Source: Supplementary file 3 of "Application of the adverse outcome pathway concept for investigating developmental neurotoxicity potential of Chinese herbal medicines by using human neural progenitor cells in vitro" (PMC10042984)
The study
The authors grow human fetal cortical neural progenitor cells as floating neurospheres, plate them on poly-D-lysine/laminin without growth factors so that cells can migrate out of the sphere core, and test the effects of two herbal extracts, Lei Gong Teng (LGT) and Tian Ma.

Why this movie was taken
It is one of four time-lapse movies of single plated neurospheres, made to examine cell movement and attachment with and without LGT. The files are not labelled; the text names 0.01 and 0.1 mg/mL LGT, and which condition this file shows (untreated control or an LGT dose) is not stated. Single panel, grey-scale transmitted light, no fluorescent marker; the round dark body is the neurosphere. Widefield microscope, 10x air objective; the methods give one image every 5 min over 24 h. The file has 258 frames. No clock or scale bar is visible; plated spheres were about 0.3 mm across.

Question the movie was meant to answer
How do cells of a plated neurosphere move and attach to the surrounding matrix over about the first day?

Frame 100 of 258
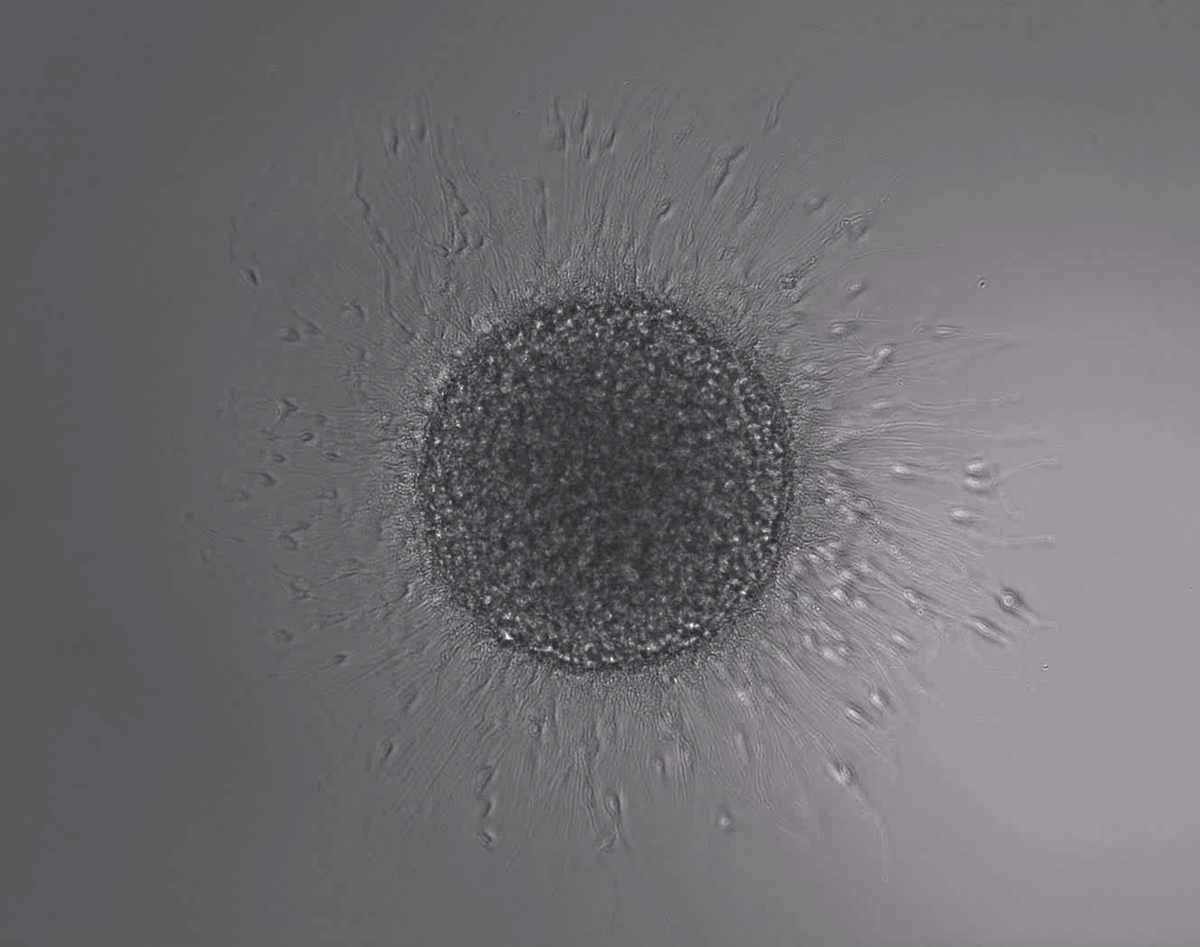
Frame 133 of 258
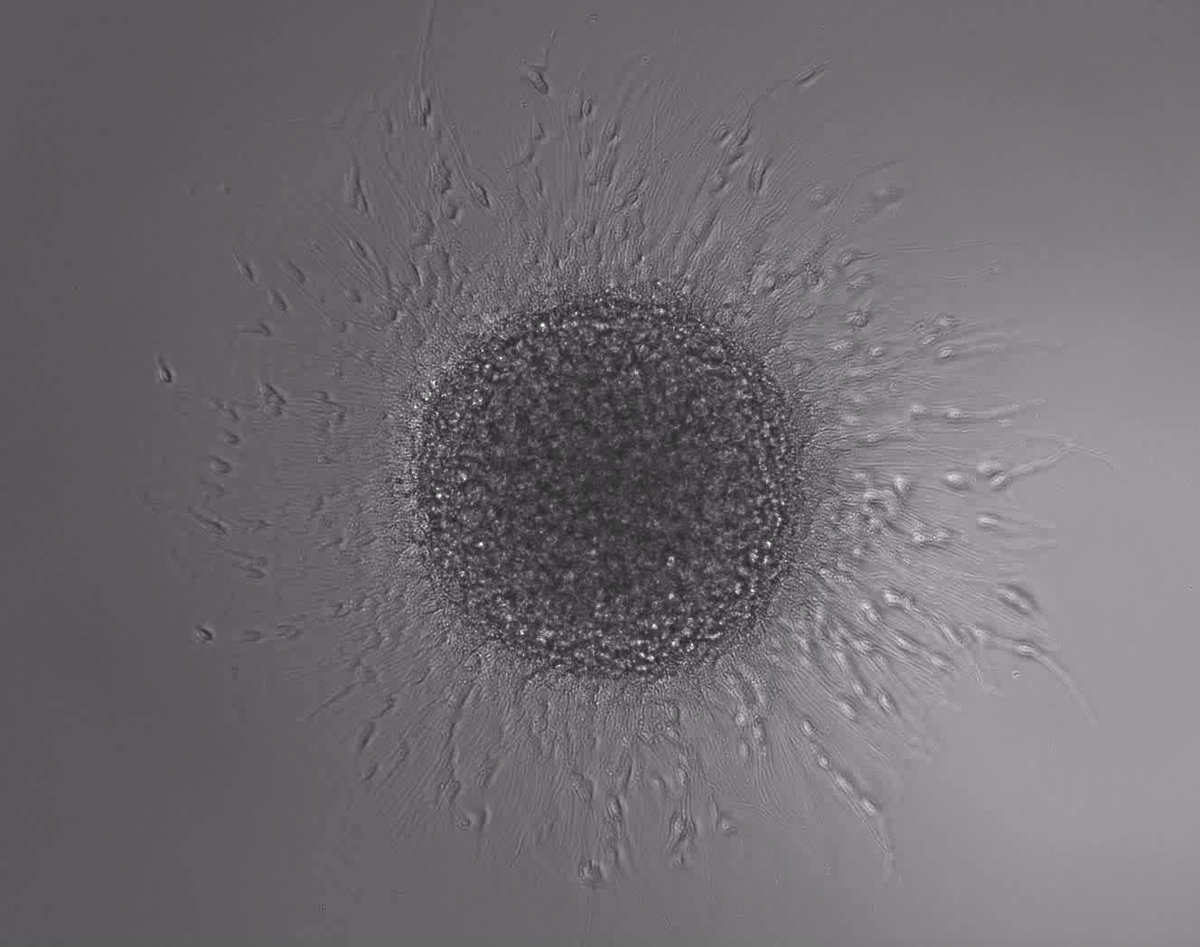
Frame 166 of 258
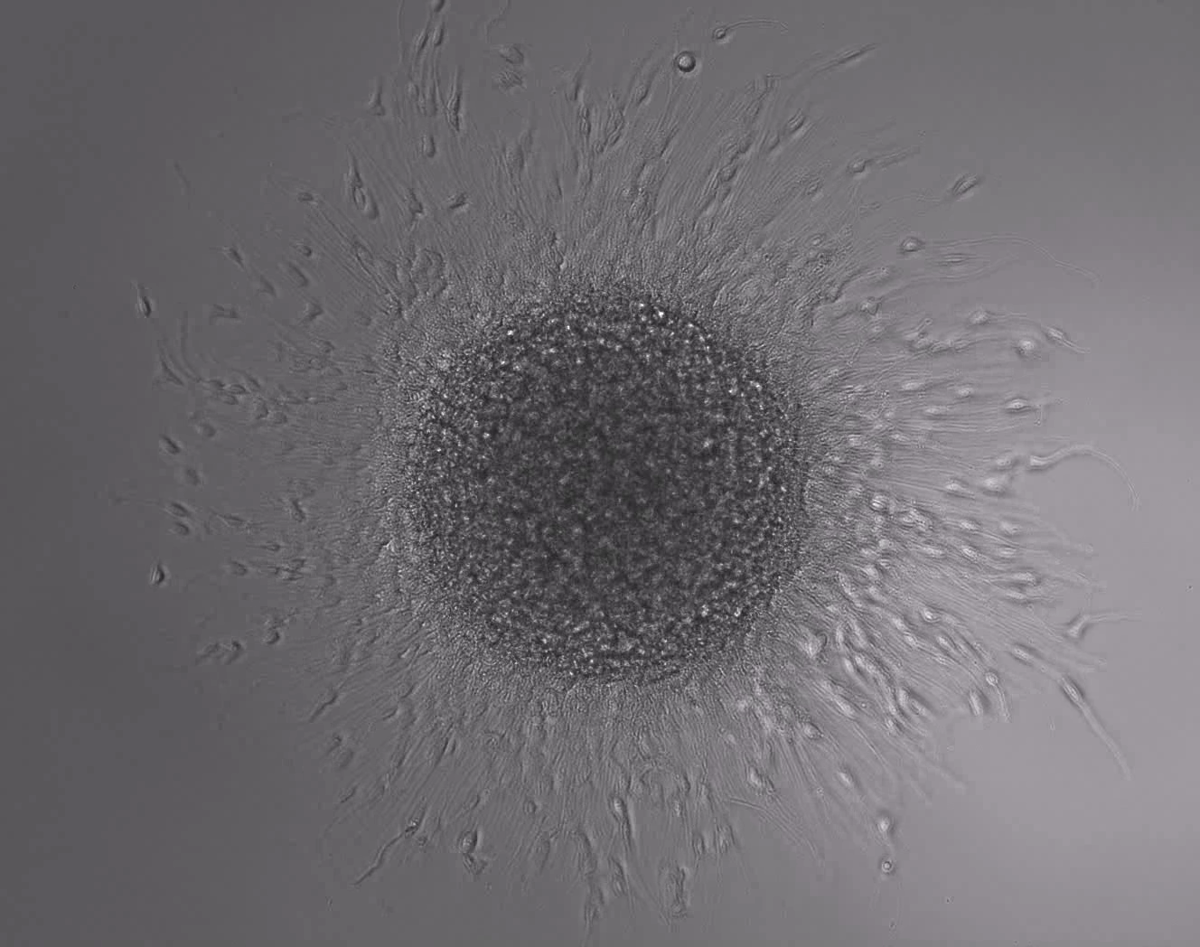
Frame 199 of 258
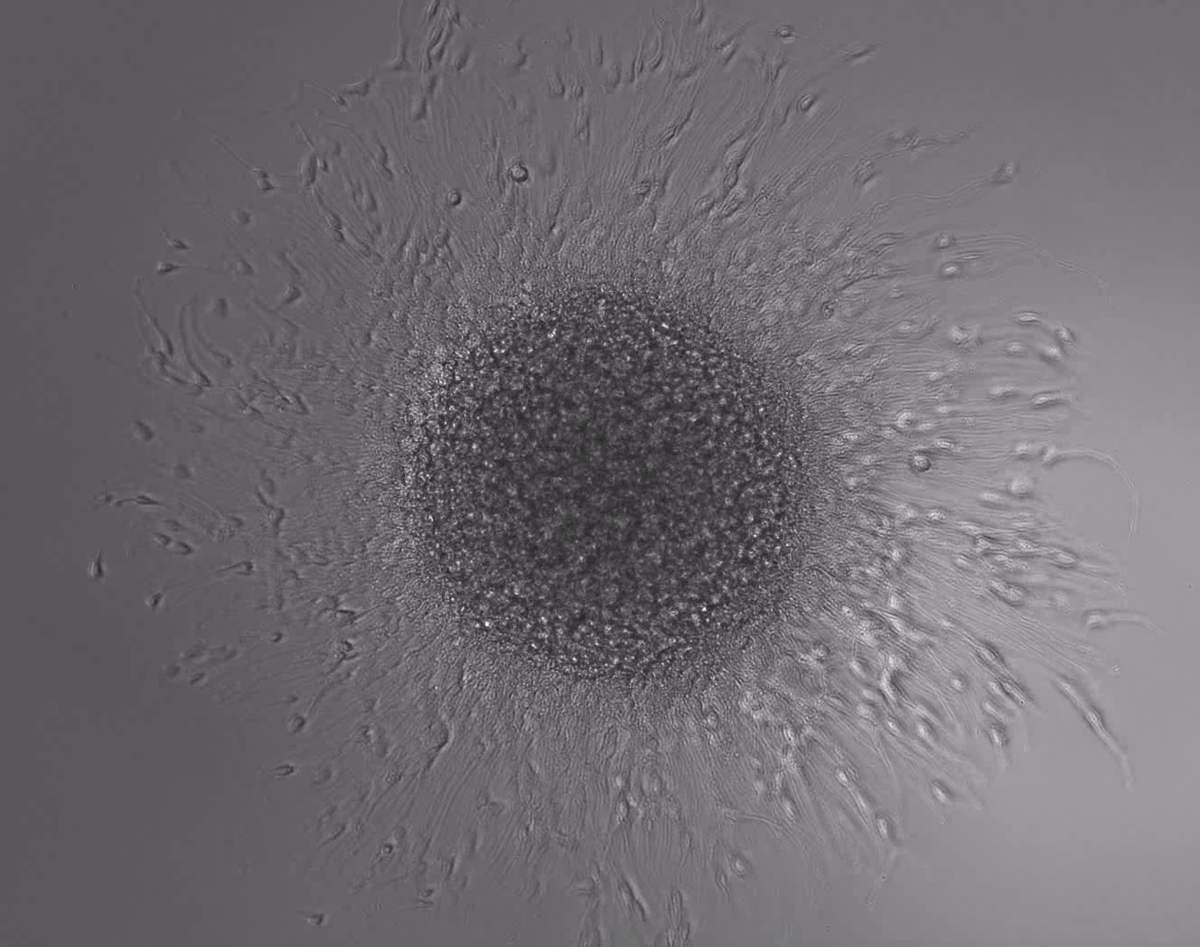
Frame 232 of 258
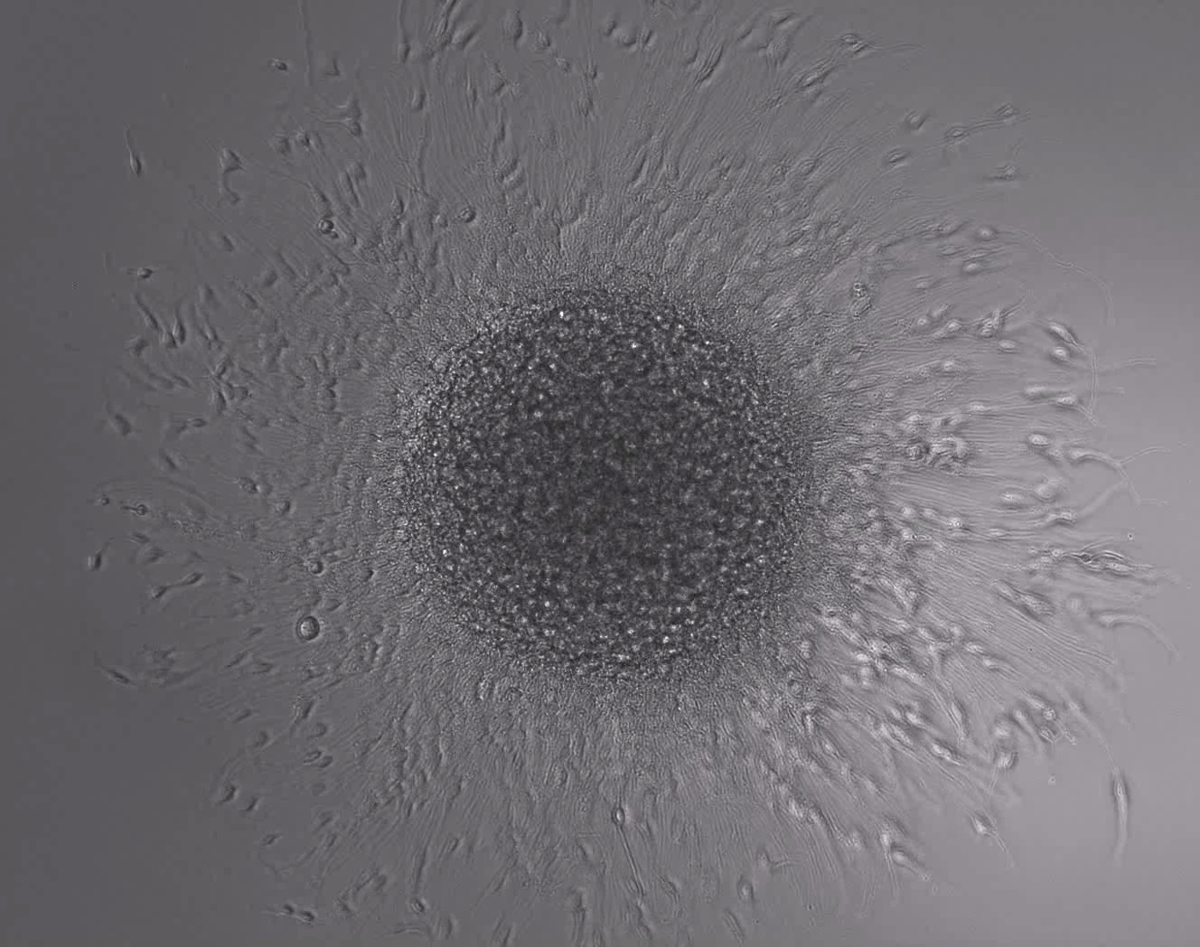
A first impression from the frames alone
Rounded cells shift about 45 µm outward before dividing, in two apparent cases. Seen: a rounded cell moved about 45 µm outward along its own process in about 20 min, stayed nearly still for close to an hour and became two-lobed at frame 154. A second round body right of the sphere is about 45 µm farther out at frame 199 than at frame 191 (roughly 40 min), and a pair was noted there at about frame 209. Known: a rapid soma jump before cytokinesis is typical of human outer radial glia. Inference: mitotic somal translocation may persist on flat laminin after cells leave the sphere. The second case rests on matching one round body across sampled frames. A counter-case weakens a fixed outward rule: a round cell above the sphere drifted about 25 µm inward (frames 184-199) before apparently dividing.

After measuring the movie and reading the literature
Two of ten dividing cells first jump outward
In one movie of a human neurosphere spreading on laminin, 2 of 10 cells clearly seen to divide in the halo first shot at least about 50 micrometres outward along a process, rounded up, paused and then split, while the other 8 moved less, more slowly or inward.

Cells leaving a plated human neurosphere crawl outward, and some divide in the halo. The first reader proposed that two jump about 45 um outward before dividing, like outer radial glia performing mitotic somal translocation. The tests that would prove this, a live nuclear label, HOPX/SOX2 staining and myosin or ROCK inhibition, do not exist for this movie, and the fast tail of my own speed control was not checked by eye.

The first case is real. A thin process points outward at frames 133-137; a soma sits near its base at frame 137; by frame 138 a rounded cell is about 55 px further out and coasts to a halt by frame 144. The cleanly tracked part is 55 um; hand-linked earlier steps would make it 105-135 um. It stays still for about 50 min and is two-lobed at frame 154.

The second case is wrong. The round cell of frame 191 splits at 192-193; the one at 199 is a neighbour that rounds with about 9 um of movement and divides at 208-209. A genuine second example lies above the sphere: 47 um cleanly tracked, about 118 um with hand-linked steps (frames 159-167), then a pause and a split at 173.

So 2 of 10 clearly dividing cells jump. Of the other eight, one travels 36 um outward slowly before rounding, two move 27-28 um inward, and five stay within about 10 um once rounded, one of them with an unclear start. In MOESM2, 0 of 7 clear divisions show a comparable jump; one shifts about 16 px. MOESM4 and MOESM5, with sparse halos, were not adequately searched.

Ordinary halo features move a median 2.8 px in 25 min, 95th percentile 21, but the unverified maximum is 63 px. The clean segments (about 62 and 54 px) are thus at the top of that range, and only the hand-linked paths exceed it. Fast migration or recoil toward the surviving adhesion therefore remain open.

What is seen is a sequence: process, soma run, rounding, pause, cleavage. Its cause and the cell type are untested. MST is the best fit, at about 60%.

The searched text, Figs 1-2 and supplement do not describe it. Jump-and-divide is established for dissociated human radial glia on Matrigel (PMC7467727); expanded neurospheres on laminin have been filmed dividing without such a report in the passages read (PMC2951355). Only the setting is new.

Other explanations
1. Passive recoil: a rounding cell is pulled toward its strongest remaining attachment. About 22%. For: movements of both signs occur around rounding, including 27 um inward as one cell rounds (f202-207). Against: the hand-linked jumps are larger and begin before full rounding.
2. Ordinary fast migration that happens to precede division. About 15%. For: the control tail reaches 53-63 px in 25 min; one dividing cell travelled 36 um slowly outward before rounding; a small cell moved about 80 px in 70 min (f150-164). Against: 95% of features moved less than 21 px in 25 min, and both jumpers stop and divide within about an hour.
3. Identity swap or a floating cell settling. About 3% for the rounded segments (NCC 0.73-0.98); about 10-15% for the earliest hand-linked steps of either case, which would shorten the jumps to 47-55 um. A swap is the correct account of the reader's second case.
4. Stage drift or splice: excluded as a cause; drift at most 0.5 px/frame and neighbours stay put. The rise in frame difference every 12 frames is probably compression keyframes (inference).

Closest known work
Nearest: PMC7467727 (opened; eLife 2020). Same: human cortical progenitors plated flat, 'jump and divide' MST along one long process. Different: acutely dissociated, GFP-labelled cells on Matrigel-coated glass, imaged every 20 min, in a study that characterises HOPX-positive oRG. It cites Hansen 2010 and Ostrem 2014 for MST and its ROCK/myosin II dependence; I did not open those two.
PMC2951355 (opened; PLoS One 2010). Same: expanded human cortical neurospheres on polylysine/laminin without growth factors, dividing radial glia with long processes. Different: reports process retraction or retention and rounding; the passages read mention no pre-mitotic soma jump.
PMC5290330 (title and opening only): basal-process behaviour in human neuroepithelial and radial glial mitosis.
Left as new: only the setting, that is two such events in an expanded neurosphere halo on laminin, unlabelled, with inward and in-place mitoses beside them.

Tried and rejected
The reader's second case: rejected as a cell swap. A fixed outward rule: rejected, 2 of 10 move inward and 5 of 10 stay nearly in place. Drift: rejected. Round-cell template detector: also catches flat bright somata and missed 2 of 6 seeds at 0.6, so 2 of 10 is a count of inspected cells, not a rate. First speed control failed on an edge error, rerun; tail unverified, so no p-value is claimed. Corrected on review: (1057,444) was not in place before rounding, and the MOESM2 shift is about 16 px, not 35.

